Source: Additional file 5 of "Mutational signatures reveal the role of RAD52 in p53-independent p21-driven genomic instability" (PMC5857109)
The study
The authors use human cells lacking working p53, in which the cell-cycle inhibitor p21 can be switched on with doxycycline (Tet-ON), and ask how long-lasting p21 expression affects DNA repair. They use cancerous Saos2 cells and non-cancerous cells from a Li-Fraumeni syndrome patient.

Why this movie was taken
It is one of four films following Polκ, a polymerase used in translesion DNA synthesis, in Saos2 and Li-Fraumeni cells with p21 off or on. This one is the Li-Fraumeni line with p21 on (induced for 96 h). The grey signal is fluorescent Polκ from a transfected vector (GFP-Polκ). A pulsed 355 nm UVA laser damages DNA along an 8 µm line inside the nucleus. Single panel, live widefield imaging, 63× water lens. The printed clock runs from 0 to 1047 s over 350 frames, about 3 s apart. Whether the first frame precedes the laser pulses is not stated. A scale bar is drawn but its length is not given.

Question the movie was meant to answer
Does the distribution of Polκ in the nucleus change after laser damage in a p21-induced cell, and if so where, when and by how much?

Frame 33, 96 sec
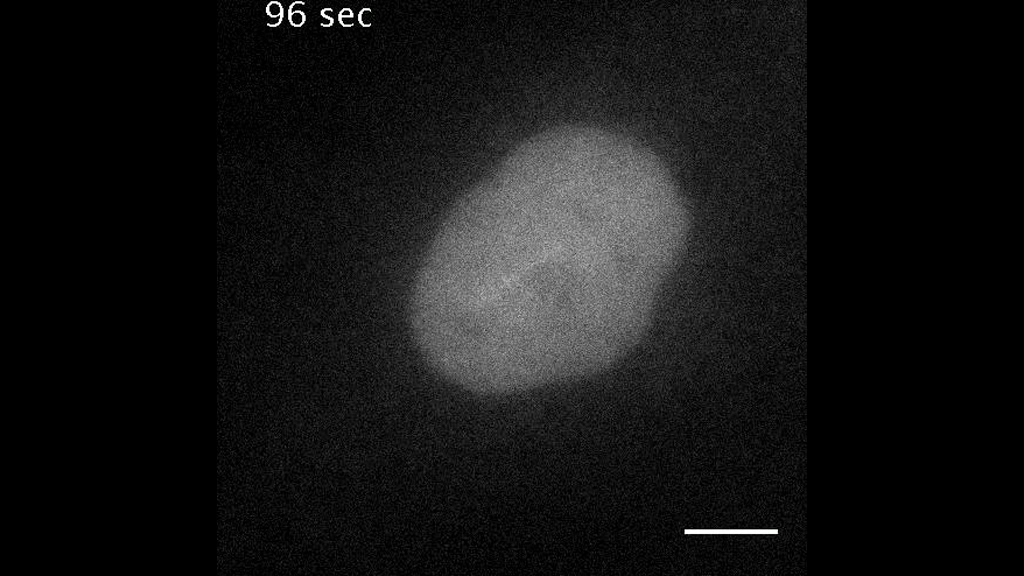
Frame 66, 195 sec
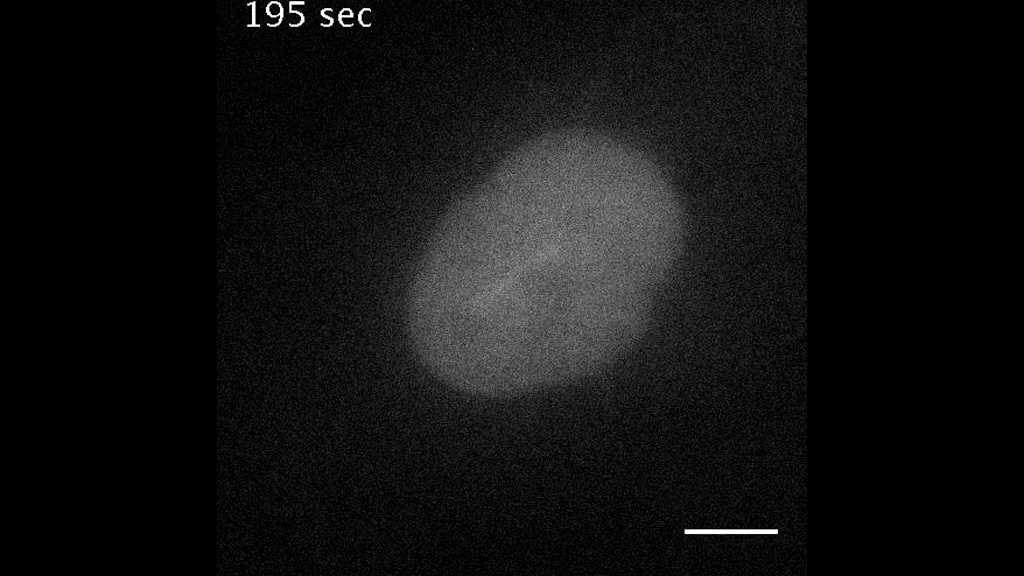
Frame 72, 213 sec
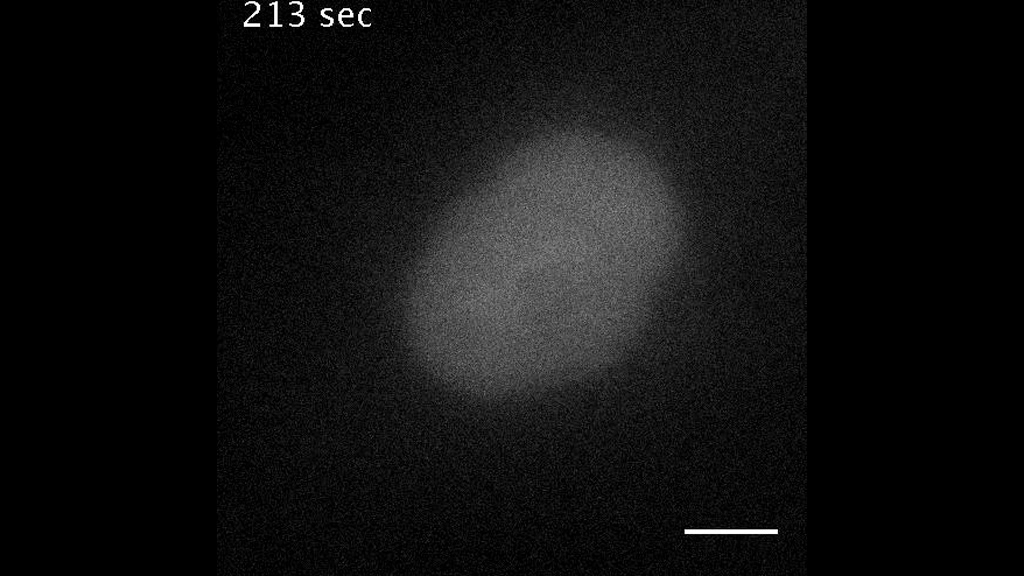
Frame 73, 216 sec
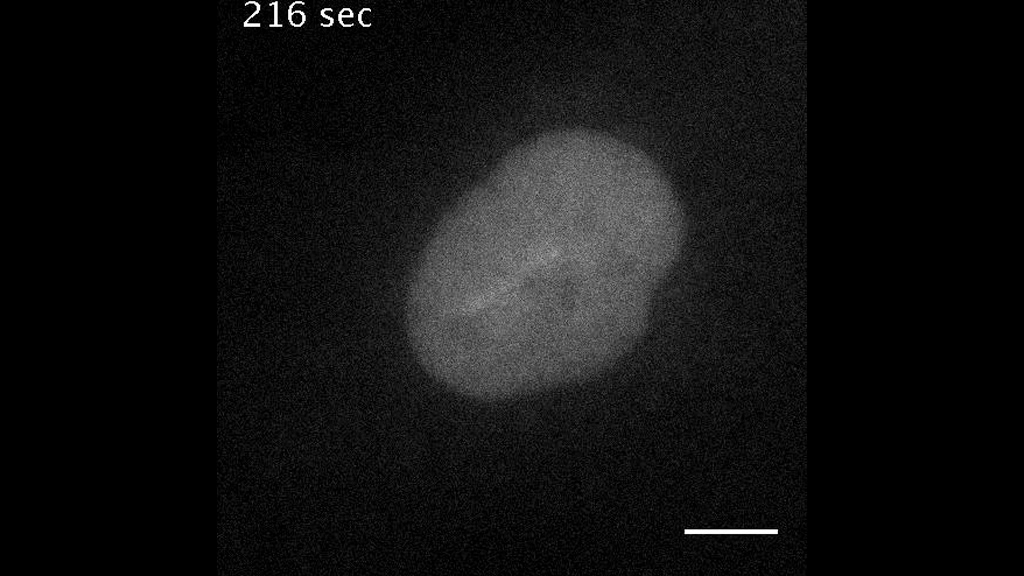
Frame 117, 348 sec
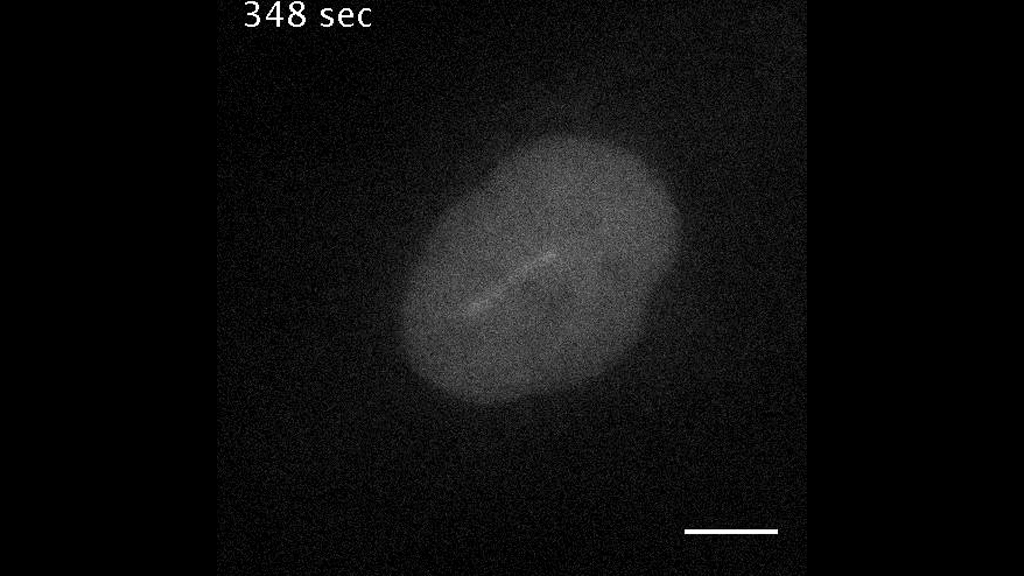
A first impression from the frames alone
Polκ loading comes in two phases: a small gain within seconds, then a later rise starting about 5-6 minutes after the pulse. Seen in frames: the stripe is about 7-8% above its flanks by 33-45 s. After the refocus at 216 s it stays near 18-19% until 348 s, then climbs to about 26% by 480 s and about 40% by 786 s. The 348-480 s rise occurs while the nuclear edge softens slightly, so better focus does not explain it. The bleached band mostly refills within 3 s, so diffusion cannot set a pace of minutes. Established: Polκ can be brought to damage through XRCC1 and through (ubiquitinated) PCNA, and p21 competes for PCNA and can be destroyed on damaged chromatin via PCNA and CRL4-Cdt2. Guess: the first phase is p21-insensitive docking at early gaps or breaks, and the second is PCNA sites opening as p21 is locally removed or as PCNA accumulates and is ubiquitinated.

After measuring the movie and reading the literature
Slow Polκ gain, but no delayed second phase
In the one p21-expressing cell filmed here, a fluorescent repair polymerase builds up on laser-damaged DNA within tens of seconds and then keeps gaining slowly relative to the fading nucleus, but a separate second wave starting after 5-6 minutes is not supported once every frame, focus and bleaching are taken into account.

Only one p21-on Li-Fraumeni Polκ cell is available, and neither p21, PCNA nor XRCC1 is imaged, so cause cannot be tested here. The laser acts between 15 and 18 s. A dark band appears at 18 s, is almost refilled by 21 s, and a thin Polκ line grows out of it. Its excess over the flanks is 8-9% by 30-45 s and 32-33% raw at the end (0.48 background-corrected). The question is whether the later gain is a separate event beginning 5-6 minutes after damage.

That is not supported. In every-frame data the corrected excess climbs through the supposed plateau: 0.208, 0.222, 0.235, 0.239 up to 348 s, then 0.262, 0.278, 0.313, 0.317. With edge sharpness as covariate the slope before 348 s is already 0.032±0.009 per 100 s; 'flat then rising at 348 s' fits worse than a straight rise, and the best break is a slow-down near 586 s, itself possibly defocus. Against this, 351-480 s is steeper, and delayed models fit slightly better, but with an onset wandering from about 170 to 311 s.

Two imaging effects shape the staircase. Refocusing at 216, about 651 and 786 s brightens the line 1.2-1.6 fold at once. And flank signal bleaches about sevenfold, while the line's excess stays near 16-18 grey levels from 216 to 480 s, then falls to 11: the ratio rises because the denominator fades. That is relative accumulation only if the line is GFP-Polκ bleaching like the rest. A wholly static laser product is disfavoured, since the narrow line starts at about 5 units and grows; a partial one of about 7 units would erase the gain after 650 s.

None of 3 other Polκ films shows a sustained late rise. Both p21-off cells peak within 1-3 min and fall, while also losing focus. Saos2 p21-on peaks near 1.5 min, dips, recovers to about that level by 5-6 min and declines slowly; that recovery is the one hint for a second step, untested for focus.

Fig. 1e plots the averaged Li-Fraumeni +Dox response as a fast partial rise and slow creep to about 450 s; the p21-off mean creeps up too, one of the reader's own refuting conditions. A dip and step near 210-215 s in the +Dox mean matches this film's refocus.

p21 removal opening PCNA sites is plausible from published work on slow PCNA loading and delayed Y-polymerase foci, but untested. I commit to one fast step plus smooth slow relative accumulation in this cell, with steps added by focus and bleaching (about 70%).

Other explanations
(1) A real second recruitment step (PCNA sites opening as p21 is removed). For: steeper stretch 351-480 s and slightly better delayed models; a dip-and-recovery between about 200 and 350 s in the Saos2 p21-on cell (area/flank 6.6 to about 8), though that only returns to its first peak and was not focus-tested; p21 degradation relieves a delay in Y-polymerase foci. Against: no flat interval, best break is a slow-down; the paper's p21-off mean creeps up late too. About 10%. 
(2) A non-bleaching fluorescent laser product inflating the ratio as GFP bleaches. For: absolute excess nearly constant while flanks lose about 40% between 216 and 480 s; photoconversion artefacts exist with Hoechst, though no Hoechst or other sensitiser turned up in the searched Methods passages. Against as full explanation: the narrow line is only about 5±2 grey levels at 18-27 s and grows to about 9 by 100 s while GFP bleaches; making the 216-480 s ratio flat needs about 14 of 17.6 units static (a check and inference); the pure constant-brightness model fits worst (AIC -2027). But a 7-unit offset would leave 0.13 to about 0.18 (216-480 s) and no net rise after 650 s (0.22, 0.20, 0.17). As a partial contributor it is open. About 15% as the main cause. 
(3) Focus alone. It makes the jumps, but ratio rises between matched-focus windows (edge 0.041: 0.21 at 216-243 s, 0.42 at 660-717 s). About 5%. 
(4) Diffusion refill: the band is mostly gone within one frame, so excluded for the slow part.

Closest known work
Nearest: PMC5857109 (source, opened): same experiment; its mean curve already has fast plus slow parts with p21 on and off; does not discuss them and stops near 450 s. Left as new: only that one cell's ratio goes on rising to 1047 s, with the static-fluorescence caveat. 
PMC2039748 (opened, passages): after 405 nm microirradiation in HeLa, XRCC1 loads at once and peaks in 1-2 min while PCNA rises slowly over 5 min and is stably bound. Same: the fast and slow platforms invoked; differs: no Polκ, no p21. 
PMC3737556 (opened, passages): non-degradable p21 blocks, and degradable p21 only delays, Y-polymerase foci after UVC, through the PIP box; the delay vanishes as p21 is degraded. Same principle; differs: fixed-cell foci after UVC, not a laser line in live cells. 
PMC6392149 (opened, passages): Hoechst photoconversion can mimic GFP recruitment at UV-laser sites. Same artefact class; Hoechst use not found in the source's searched passages. 
XRCC1/ubiquitinated-PCNA routes for Polκ are recalled as established knowledge; my search did not bring up that paper.

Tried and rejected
Gaussian-plus-curved-baseline fit of the line: ratio rises in the same way, absolute amplitude about 17-18.7 from 226 to 466 s; fitted width jumps after 786 s (5.6-6 to about 7.3 px), so area values there are not comparable. One, two, fast-plus-linear, delayed and constant-brightness models with focus term; on the coarser area/flank series the models are nearly indistinguishable (AIC -17 to -21). Straight, quadratic and broken-line fits with block bootstrap. Narrow-line test in the first frames with the pre-laser profile subtracted. Dim-patch contrast as a second focus measure: too weak (0.97-1.03) to use. Noise-versus-mean as a check on display linearity: only roughly linear, background partly clipped. First segmentation script crashed and was rerun.

